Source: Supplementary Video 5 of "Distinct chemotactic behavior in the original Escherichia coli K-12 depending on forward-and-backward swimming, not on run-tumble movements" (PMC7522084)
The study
The authors compare an original K-12 strain, ATCC10798, with W3110, a K-12 derivative that is wild type for chemotaxis. They examine swimming, filament shape, motor rotation and the filament protein FliC.

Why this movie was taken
It shows the W3110 strain; a separate movie shows ATCC10798. Living cells are stuck to glass treated with poly-L-lysine and BSA, so that filaments can still turn. Filaments are labelled with the dye Cy3 through biotin and streptavidin, and shown in white. Imaging is by total internal reflection fluorescence (TIRF), in which label lights up when it enters the thin illuminated layer at the glass, so a filament may not be visible along its whole length. Single panel; no treatment is stated. Frames are 2.5 ms apart according to the methods, and the printed clock runs from 0.00 to 1.00 (seconds, judging from the frame interval). Scale bar 5 µm.

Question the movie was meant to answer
What helical shape and handedness do the filaments of attached W3110 cells have, and how do they move as the motors turn?

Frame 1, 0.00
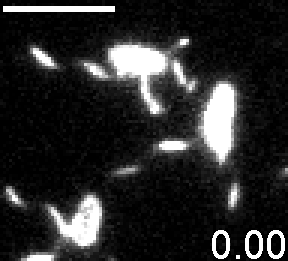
Each E. coli cell carries several flagella: a rotary motor in the envelope, driven by proton flow, turns a flexible hook and a helical filament several micrometres long built from FliC. In wild-type cells, motors mostly turn counterclockwise (viewed along the filament toward the cell), so left-handed "normal" filaments can bundle and push. When phosphorylated CheY switches a motor clockwise, torque can convert its filament to right-handed forms. Here the bodies are anchored, so motor output should appear as filament turning, and the movie can test what helix W3110 builds.

Several cells lie on the glass with filaments extending outward. The filaments appear as separate slanted streaks because only the part of each turn nearest the glass is strongly lit. Successive streaks beside three cells lie roughly 2.1–2.4 µm apart, close to the pitch known for the normal form. They tilt the same way relative to their filament axes, suggesting a shared handedness, probably left-handed given that pitch; image orientation is not stated, so tilt alone cannot settle it. The shorter projections around the upper cell show too few turns to classify. One frame cannot reveal rotation; if the motors are turning, the lit segments should travel along each filament.

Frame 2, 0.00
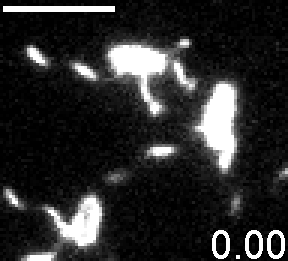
The motors on two cells are turning their filaments, and the helical waves travel outward from the body. On the upper cell's long filament and both filaments of the right-hand cell, the lit segments move roughly 0.3–0.6 µm away from the cell while keeping their tilt, with spacing still about 2.2–2.3 µm where two turns can be compared. The helices are therefore rotating without visibly changing form. New lit stubs at the right-hand cell's edge are probably the next turns reaching the glass.

If these frames are consecutive, about a fifth of a turn in 2.5 ms implies some 60–100 turns per second, plausible for a proton-driven motor. Outward waves fit a left-handed filament turned counterclockwise, the pushing mode, though a right-handed one turned clockwise would look similar.

The lower-left cell's filament and the upper cell's short projections barely shift, perhaps because they are stuck to the glass or slowly driven.

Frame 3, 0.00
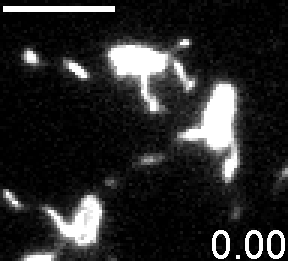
The motors on the upper and right-hand cells keep turning their filaments in the same sense, with no reversal. The upper cell's long filament carries its lit turns outward by another 0.3–0.4 µm, and the right-hand cell's two filaments by about 0.4–0.6 µm. The stub on the right-hand cell's left side has lengthened into a full lit segment about 2.2 µm behind the next one, supporting the earlier guess that it was a new turn reaching the glass. The lower stub is likewise separating from the body.

Tilt and pitch persist, so the torque is rotating the helices without converting their form, as expected for the normal filament under steady counterclockwise drive. The alternative, a faster backward rotation undersampled by the camera, would need speeds well above those usual for filament-loaded motors. Outer segments on the right-hand cell dim, probably because those turns lie farther from the glass.

The lower-left cell's filament still holds its position, which favours a stuck or stalled filament.

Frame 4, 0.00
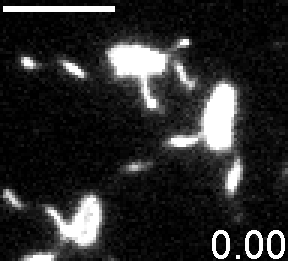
The right-hand cell's motors continue to drive both filaments in the same direction. The inner turn of its left-hand filament has pulled clear of the body except for a thin link, and the next turn out has moved with it by roughly 0.5–0.7 µm, keeping a spacing near 2.4 µm. The lower filament's inner turn advances about 0.5 µm and also leaves the body. This is nearly a quarter turn, or about 90–110 turns per second if the frames are consecutive. Pitch and tilt persist, so the filaments still rotate as stable, normal-like helices.

The upper cell's long filament advances only about 0.1–0.2 µm, well under its previous step, so its rotation is slowing: the motor may have weakened, paused or met more drag. Its outermost lit segment also shifts sideways, perhaps as the free end swings around. One interval cannot distinguish slowing from a change in how the filament meets the glass, and nothing reverses.

The upper cell's short projections and the lower-left filament change little, so they still look held or stalled.

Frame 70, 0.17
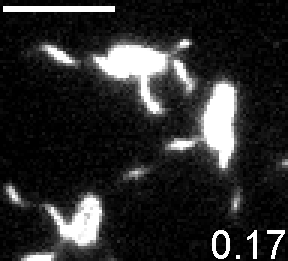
The right-hand cell's two motors drive their filaments outward throughout the 0.17 s, at about 90 turns per second on the left filament and 85 on the lower one. That is some 14–16 turns each with the same tilt and pitch, as expected for left-handed normal filaments under steady counterclockwise drive.

The upper cell's long filament behaves differently. Within about 20 ms it stops and around 0.03 s slips back by about a third of a turn. It then stands nearly still, its lit turns so dim from about 0.04 to 0.09 s that most of it has probably lifted off the glass. It advances about one turn near 0.1 s, pauses again, and at about 0.13 s restarts abruptly at roughly 125 turns per second, still at the normal-like pitch. A filament that caught and then came free would do this, and so would a motor pause; the small backward slip could be the strained hook and filament unwinding or a very brief clockwise episode. The right-hand cell's uninterrupted rotation argues against a cause shared by the whole field.

The lower-left cell's filament keeps almost the same position, which strengthens the case that it is stuck or stalled. The upper cell's short projections also stay in place, though the lower one shows a curved end that lengthens and shortens, so its free part still flexes.

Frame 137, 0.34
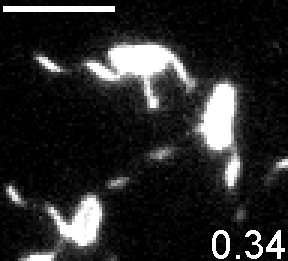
The upper cell's long filament stops once more, from about 0.21 to 0.235 s, its lit turns holding place at the normal-like spacing, then restarts at about 140 turns per second. By 0.34 s it advances unevenly, with steps falling from about 0.8 to 0.2 µm within one turn. Repeated stops with full-speed recovery and unchanged pitch suggest that glass contact or flexing varies its drag; a pausing motor is not excluded. The right-hand cell's two filaments turn outward without interruption at about 90 turns per second (left) and 95 (lower), so torque has produced no lasting conversion from the normal-like helix.

A further filament of the upper cell starts moving. The small projection at the cell's pole, held since the start, vanishes at about 0.18 s. At about 0.22 s a lit turn appears along the body's upper side, drifts away until about 0.28 s, and is followed by turns that sweep outward about 70–75 times per second. Probably the held filament came loose and its motor began to turn it, though these could be two different filaments. Its passing turns brighten the base of the neighbouring right projection, which itself stays put.

The lower projection goes from long and curved to short and straight within milliseconds, so it flexes or turns while partly caught. The lower-left filament still looks stuck or stalled.

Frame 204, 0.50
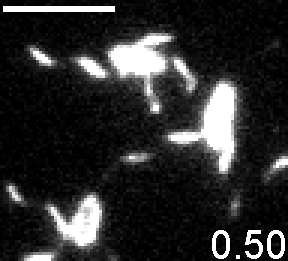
The motor of the upper cell's newly mobile filament appears to reverse and then reverse back. Its lit turns run outward until about 0.385 s. From about 0.39 to 0.48 s each turn first lights away from the body and then slides in toward it, about every 12 ms; by 0.50 s they run outward again, about 0.4 µm per interval. Inward waves on a left-handed normal filament mean clockwise rotation, so a counterclockwise–clockwise–counterclockwise sequence is the simplest reading. The turns seem to keep the shared tilt, but pitch cannot be measured here, and a swinging filament could exaggerate the motion.

The same cell's long filament meanwhile drives outward at about 120–130 turns per second, slowing only near 0.50 s. If the reversal is real, the two motors of this cell switched separately.

The right-hand cell's left filament slows between about 0.45 and 0.50 s to roughly half its speed, nearly stopping once, then recovers to about 95 turns per second. It never runs backward and its spacing stays near 2.1–2.3 µm, while the same cell's lower filament continues at 90–100. A local rise in drag therefore explains this better than a loss of cell-wide proton-motive force.

The lower-left filament stays stuck or stalled; the upper cell's lower and right projections remain largely held.

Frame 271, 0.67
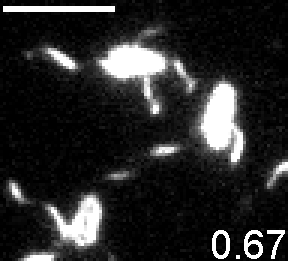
The motor of the right-hand cell's lower filament reverses. Its turns run outward at about 90 per second until about 0.57 s, halt within a few milliseconds, and creep back toward the body. Between about 0.61 and 0.645 s two successive turns sweep inward over more than 1 µm each, at up to about 55–70 turns per second. They keep the original tilt, so the helix is still the normal form and is now being turned clockwise. A filament merely snagged on the glass would not send repeated waves inward at this speed. Clockwise torque can convert a normal filament to a right-handed form (PMC3605589), but no conversion is visible yet: from about 0.65 s the filament stands still, its inner turn curved against the body's flank and a faint outer segment beyond. It may have stalled, been caught, or be winding up before a change of form.

The same cell's left filament keeps turning outward at about 75–95 turns per second, pitch near 2.3 µm, so this reversal belongs to one motor rather than to the whole cell.

The upper cell's filament above the body also changes sense: outward until about 0.58 s, inward from about 0.60 s and still inward at 0.67. That cell's long filament advances outward throughout, at about 100–125 turns per second. The lower-left filament and the short projections remain largely held.

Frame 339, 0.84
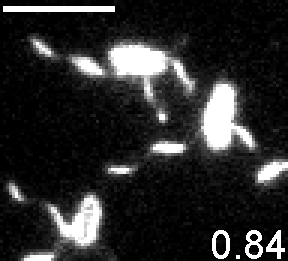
The right-hand cell's lower filament loses its extended helix and then regains it, probably by changing form and back. From about 0.68 to 0.715 s the turn lying against the flank bows out into an arc and its outer segment fades. Until about 0.81 s only a faint, short piece shows beside the body, as a filament drawn into a shorter, wider right-handed form would look, though one that had simply lifted out of the illuminated layer would look similar. At about 0.81 s a bright bent segment appears at the flank, its two limbs tilting opposite ways, and moves off about 1.6 µm in some 25 ms while a new turn emerges behind it. A kink between limbs of opposite tilt is what a boundary between two helical forms should look like, and its outward travel fits counterclockwise torque restoring the normal form from the base. No more than one turn of the other form is ever lit, so it cannot be named. The bright segment near the field's edge at 0.84 is this travelling piece, now overlapping a filament that was already there.

The cell's left filament turns outward throughout, slowing to about 45–65 turns per second near 0.84 at a spacing near 2.2 µm; drag has probably risen. The upper cell's long filament continues at about 120–130. The turns above that body move inward until about 0.70 s, fade, and run outward again from about 0.77 s. The lower-left filament remains fixed.

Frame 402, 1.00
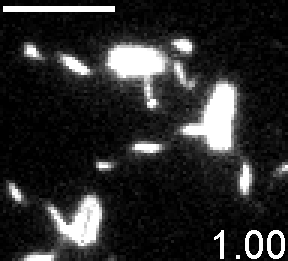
The right-hand cell's lower filament is a normal-like helix driven outward again. From about 0.85 s turns emerge from the body's flank and run outward at about 100–110 per second, slightly faster than before its reversal. At first its axis points well to the side of its earlier course; by 1.00 it has swung some 25–30° back while its turns keep the shared tilt, so the helix moves as a unit on its flexible hook. Full-speed outward drive after inward waves and a kinked, shortened stage fits a completed counterclockwise–clockwise–counterclockwise cycle with the normal form restored. As its axis swings, its outer turn crosses the separate filament at the field's edge, which flickered there before this filament reached it.

The cell's left filament has recovered to about 90–95 turns per second, consistent with its slowdown being reversible drag. The upper cell's long filament stays near 125–130, both at pitch about 2.2–2.3 µm. Above that body, turns keep moving outward about 60 times per second.

The upper cell's lower projection shortens, probably by flexing; the lower-left filament remains fixed. The freely turning filaments thus end as they began: normal-like, probably left-handed helices driven counterclockwise.

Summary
Each W3110 cell's rotary motors drive flexible hooks and FliC filaments. With the bodies anchored, torque appears as helical waves along the filaments. The right-hand cell's left filament sent waves outward throughout, mostly at 75–100 turns per second with two slow spells. The upper cell's long filament stood almost still from about 0.01 to 0.12 s and again from 0.21 to 0.235 s, then ran outward at roughly 60–145.

The right-hand cell's lower filament ran outward at about 90 until 0.57 s. It then halted and sent two turns back toward the body at up to 55–70 turns per second, still as a normal helix. It stood still, bowed out and shrank to a faint piece by the flank. At about 0.81 s a kinked segment emerged and travelled outward; from 0.85 s normal outward waves were back. A motor reversal is the best reading, with a change of form and recovery probable. A further filament of the upper cell, mobile from about 0.22 s, appears to have sent waves inward at about 0.39–0.48 and 0.60–0.70 s and outward otherwise. The lower-left filament stayed fixed.

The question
The movie answers it largely. The freely turning filaments are helices of pitch near 2.1–2.4 µm (0.00, 0.34, 1.00), matching the normal form. They share one tilt relative to the outward axis. Filaments captioned normal left-handed in the study's Videos 6 and 7 have the same tilt and a 2.3 µm pitch; those captioned right-handed tilt the other way at about 1.1–1.2 µm, and the ATCC10798 filament in Video 4 also tilts that way. If all were imaged from the same side, these W3110 filaments are left-handed. Outward waves then mean counterclockwise rotation, the prevailing state, and inward waves on the same helix mean clockwise (0.61–0.645). Any converted form at 0.68–0.84 shows too few turns to name.

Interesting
1. Motors on one cell seem to switch separately: the lower filament reversed while the left one kept driving outward (0.67), and the upper cell's two filaments also disagreed in direction (0.50, 0.67). Confidence is high for the lower filament, moderate for the upper cell, where swinging of the filament could mislead. A cheY deletion, which should abolish clockwise switching, would test it.

2. After the lower motor reversed, its filament kept the normal form for at least two turns before its shape changed. Torque is known to select among filament forms (PMC3605589), and in wild-type swarming cells reversals accompany a normal-to-curly change (PMC7326100). Probably clockwise strain has to build up before conversion. Confidence is moderate, since glass contact may have delayed it. Comparing the delay with load, by varying viscosity or filament length, would test it.

3. Stalls without a change of form are common: the upper long filament restarted abruptly at full speed with pitch unchanged (0.17, 0.34), and the lower-left one never turned. The helix probably does not need rotation to hold its shape, and drag from the glass probably causes many stops, but motor pauses are possible. Confidence is moderate. Varying the coating, and watching filaments after collapsing proton-motive force, would separate these.

